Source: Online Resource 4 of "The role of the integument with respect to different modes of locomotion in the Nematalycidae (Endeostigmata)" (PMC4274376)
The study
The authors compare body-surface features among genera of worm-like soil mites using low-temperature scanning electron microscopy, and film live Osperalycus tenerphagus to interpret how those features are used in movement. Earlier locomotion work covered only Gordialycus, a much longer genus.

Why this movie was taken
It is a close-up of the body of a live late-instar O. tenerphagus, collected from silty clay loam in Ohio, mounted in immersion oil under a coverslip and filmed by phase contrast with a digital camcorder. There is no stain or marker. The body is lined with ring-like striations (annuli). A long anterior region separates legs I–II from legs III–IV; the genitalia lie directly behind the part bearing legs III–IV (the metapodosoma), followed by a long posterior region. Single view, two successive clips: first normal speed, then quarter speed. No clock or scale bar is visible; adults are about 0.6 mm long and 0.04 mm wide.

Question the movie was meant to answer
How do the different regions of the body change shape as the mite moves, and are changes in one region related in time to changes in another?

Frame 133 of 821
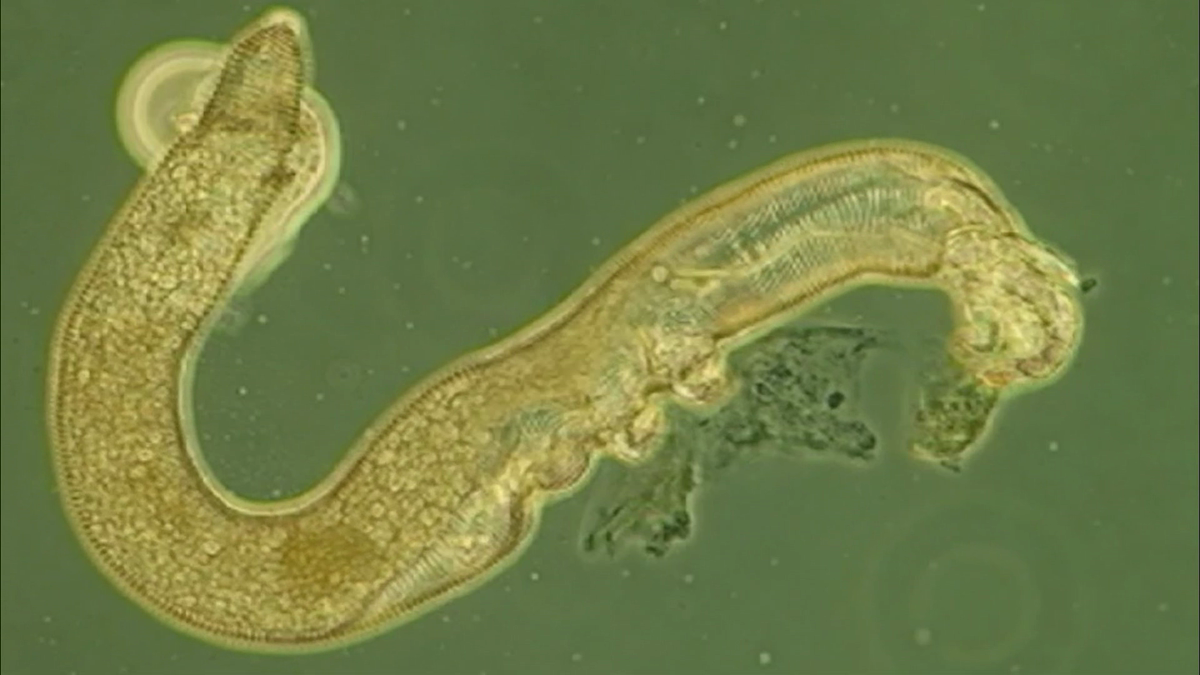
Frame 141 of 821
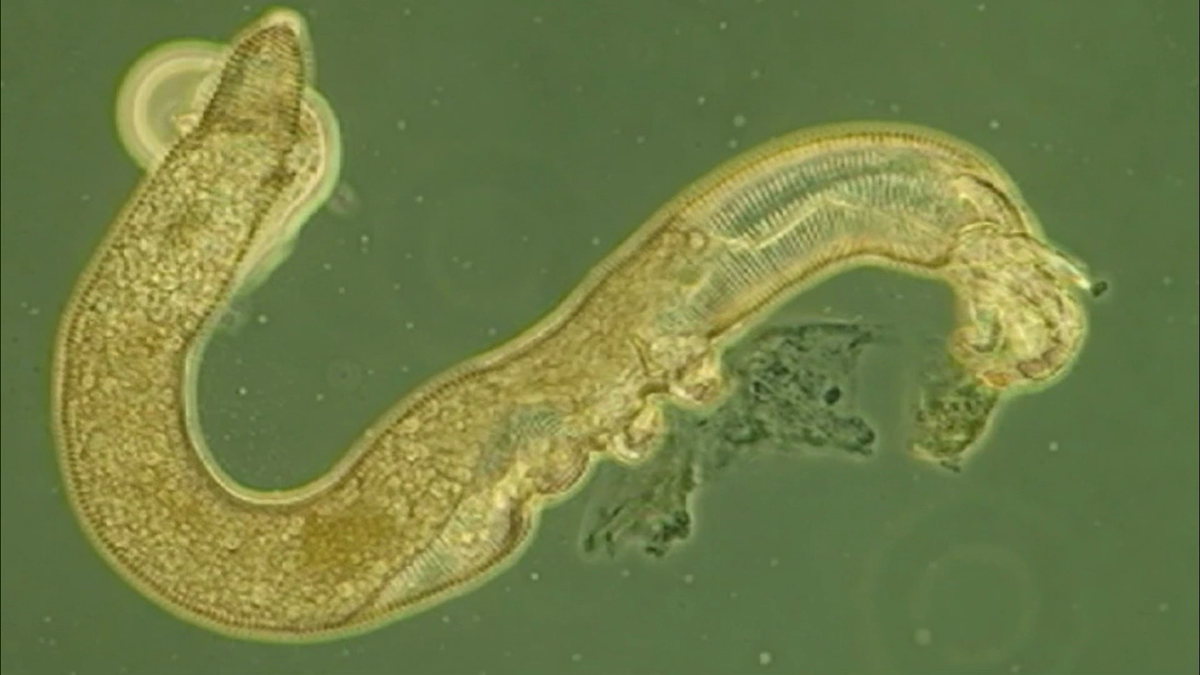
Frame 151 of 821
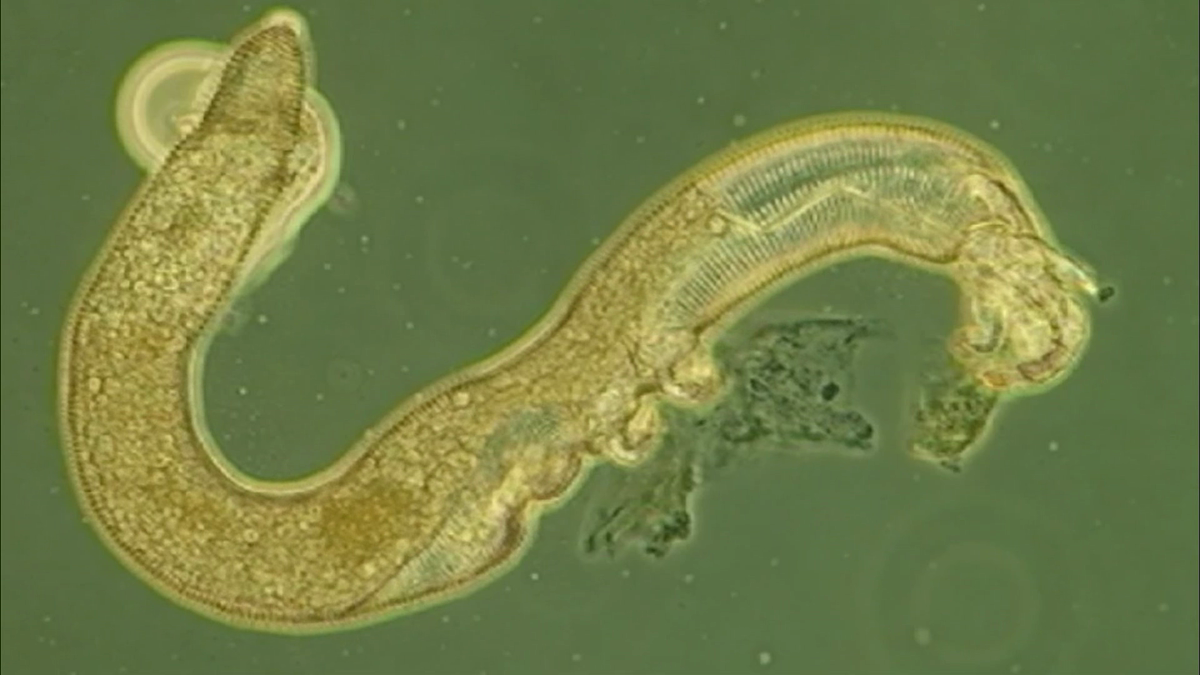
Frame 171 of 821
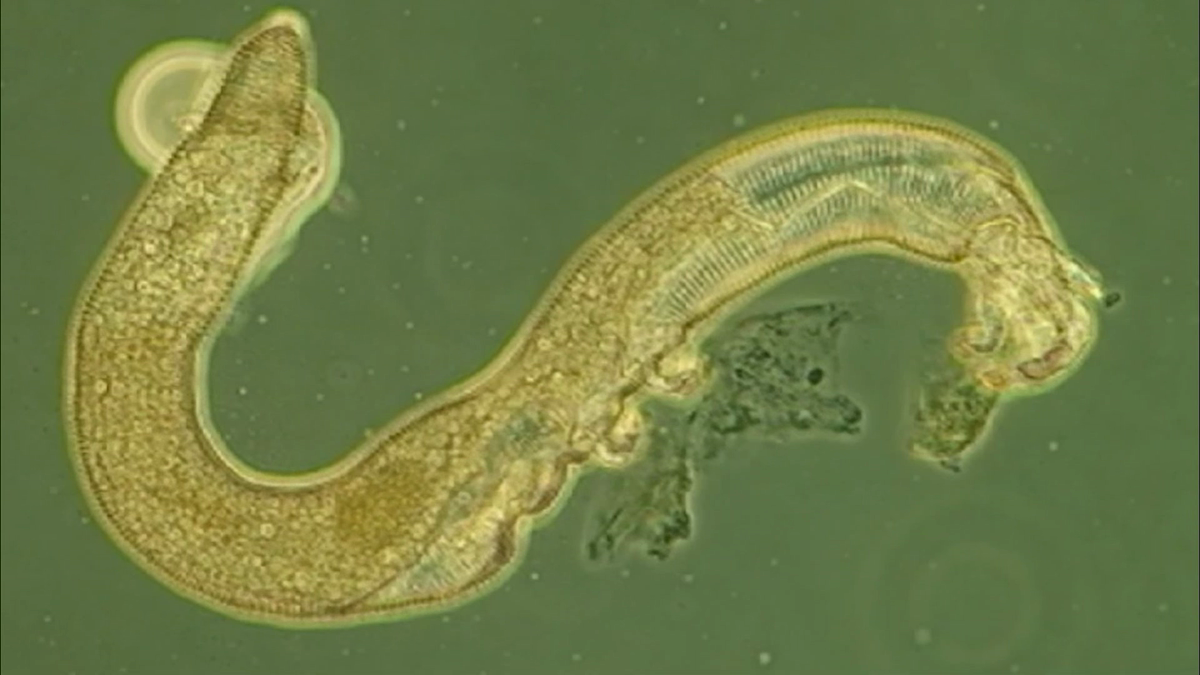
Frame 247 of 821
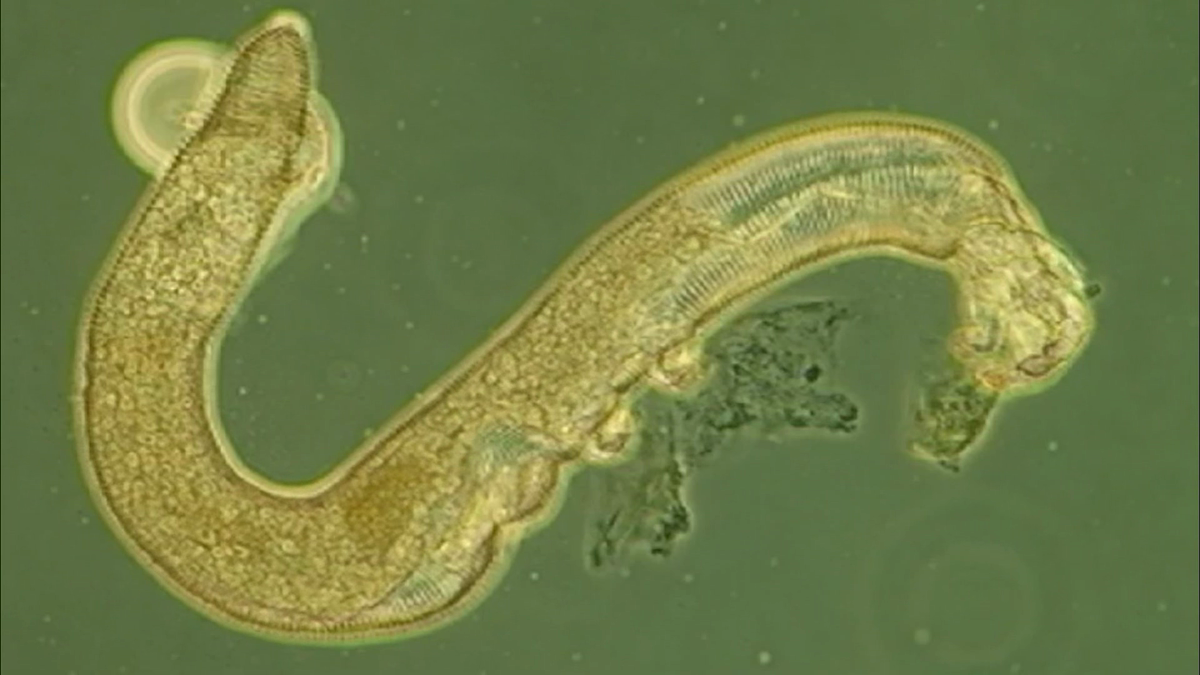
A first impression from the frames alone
The contents move like an internal piston, sliding past the wall instead of travelling with it. Seen: during the surge the granules and refractile droplet run forward past legs III–IV into the anterior base while the legs stay put and then slip tailward. The clear striated windows stay with the legs and are covered, then uncovered again on withdrawal. Inference: mobile gut or storage tissue is only loosely tethered here, so moving mass inside the cuticle may itself transfer volume. Established: gut sliding ahead of the surrounding body wall is known in crawling caterpillars. The background does not describe it for these mites.

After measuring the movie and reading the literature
Mite's insides slide forward through its leg region
In one filmed soil mite, the grainy mass inside the body slid forward past the hind legs while the skin there slipped slightly backward, and by projected area most of the volume that filled the front appeared to come from behind the legs.

The sliding is real in the one surge available; its cause is untested. No section, focal series, thickness measure or second animal exists here, and the timing test came out partly against my preferred mechanism.

As the front half swells, a refractile droplet at the leading edge of the granular mass runs about 180 px from behind legs III-IV into the anterior base, then returns. Legs III, IV and the genital bulge creep about 35-38 px the opposite way; head, tail ring and dust stay still. Relative to leg III the droplet travels about 207 px, just over one body width. This holds for 1 of 1 surge; the reverse motion against the legs occurs in 2 of 2 withdrawals, one only partly filmed.

Does the wall at the same level travel with the granules? In full-rate dorsal kymographs annuli slide tailward while granules some 20 px beneath move headward. Where only cuticle is in view, or near the tail, both bands agree. Not all readings help: wall tracking is poor at several levels, and a fixed-depth tracker gave forward motion at two positions, probably by missing the cuticle line. Part of the wall speed is contour shortening. The slip relative to the legs, which have no periodic pattern, does not depend on this. Two windows dim and clear as granules pass; the genital one follows a different schedule.

'Internal piston' fits only loosely. The core deforms and moves at unequal speeds, and the film cannot say whether it causes extension or is carried.

The area budget is additional. Area ahead of leg III rises 22.7k px2 and area behind the genitals falls 22.3k. The middle loses at most 2.5k, 8-15% of the gain in 18 of 18 choices of threshold and cut, and has refilled at the peak. The genital width is narrowest after the fastest flow. This argues that the middle is not the main net source, unlike the paper's account. But the middle shrinks first (half-change f129, against f137 in front and f147 behind), which agrees with the paper if constriction starts the surge, and the error in total area equals the middle's whole loss. Projected area is not volume.

The paper never mentions contents, though Fig. 6 displays them. It is the nearest paper opened; new are the slip and the budget. Gut sliding in crawling insect larvae I know only from memory; searches found no open account in mites. The other three movies cannot resolve contents.

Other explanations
1. Source paper's pump: metapodosomal constriction supplies the volume (main net source about 20%; as trigger, open). For: it coincides, its area falls first (half at f129), loss 8-15%. Against: loss is small and refills while the front stays full; genital minimum follows fastest flow. Left-right thickness is unseen.
2. Focus or depth illusion (about 5%): only one focal plane was filmed. Against: one droplet passes the legs and returns; static objects keep sharpness; dorsal-edge annuli and nearby granules slip oppositely in one view.
3. Annulus aliasing or arc-length artefact (about 10% for annuli; does not touch the leg result): pitch about 7-8 px makes more than 3.5 px/frame ambiguous, and the fixed-depth tracker gave the opposite sign at s=550-600. Against: traces accelerate continuously from rest; non-periodic legs and genital bulge also go tailward.
4. Gut muscle moves the contents (about 10%): not excluded; area change of the body in step with flow argues against it as sole driver.
5. Passive effect of leg slip, coverslip pressure or stage drift (about 5%): legs shift about 38 px versus about 180 px for the droplet; background stable. Coverslip confinement may still exaggerate the flow.

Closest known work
Nearest opened: PMC4274376 (the source). Same movie, same constriction and extension. Left as new: granular core sliding against wall and legs, and an area budget in which the posterior gives up most. Others opened in passages: PMC13663375, gall-mite digestive system, large midgut, dorsoventral muscles raising pressure; no sliding of contents in locomotion. PMC10299372, relatives of Nematalycidae; matches only in references. PMC9199175, Drosophila larval crawling; no match for visceral or gut. PMC6624193 and PMC12021124: no visceral-piston passage. PMC11177778: search opening only, general hydrostatic skeletons. From memory, not opened: gut sliding ahead of the wall in Manduca caterpillars (Simon and colleagues 2010) and visceral pistoning in fly larvae, so the kind of effect is known in insects. Haupt and Coineau 1999 on Gordialycus could not be read and may describe contents.

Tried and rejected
Quarter-speed clip as a repeat: it replays f109-217. Annulus pitch by Fourier transform as an independent strain measure: unstable. Tracking the window above legs III-IV by correlation: lost when covered (0.48 at f133), so local colour was used, itself imperfect. Wall speeds of -2 to -3 px/frame as laboratory motion: rejected, legs move only about 0.6 px/frame; much of the rest is contour shortening. Fixed-depth wall readings at s=550-600: positive, conflict with ridge-following kymograph, unresolved. Wall at s=700-850 in the fastest phase: too poor to quote. Rigid piston: rejected. Posterior leading the surge: not supported, its area loss lags. Other movies: contents not resolvable.

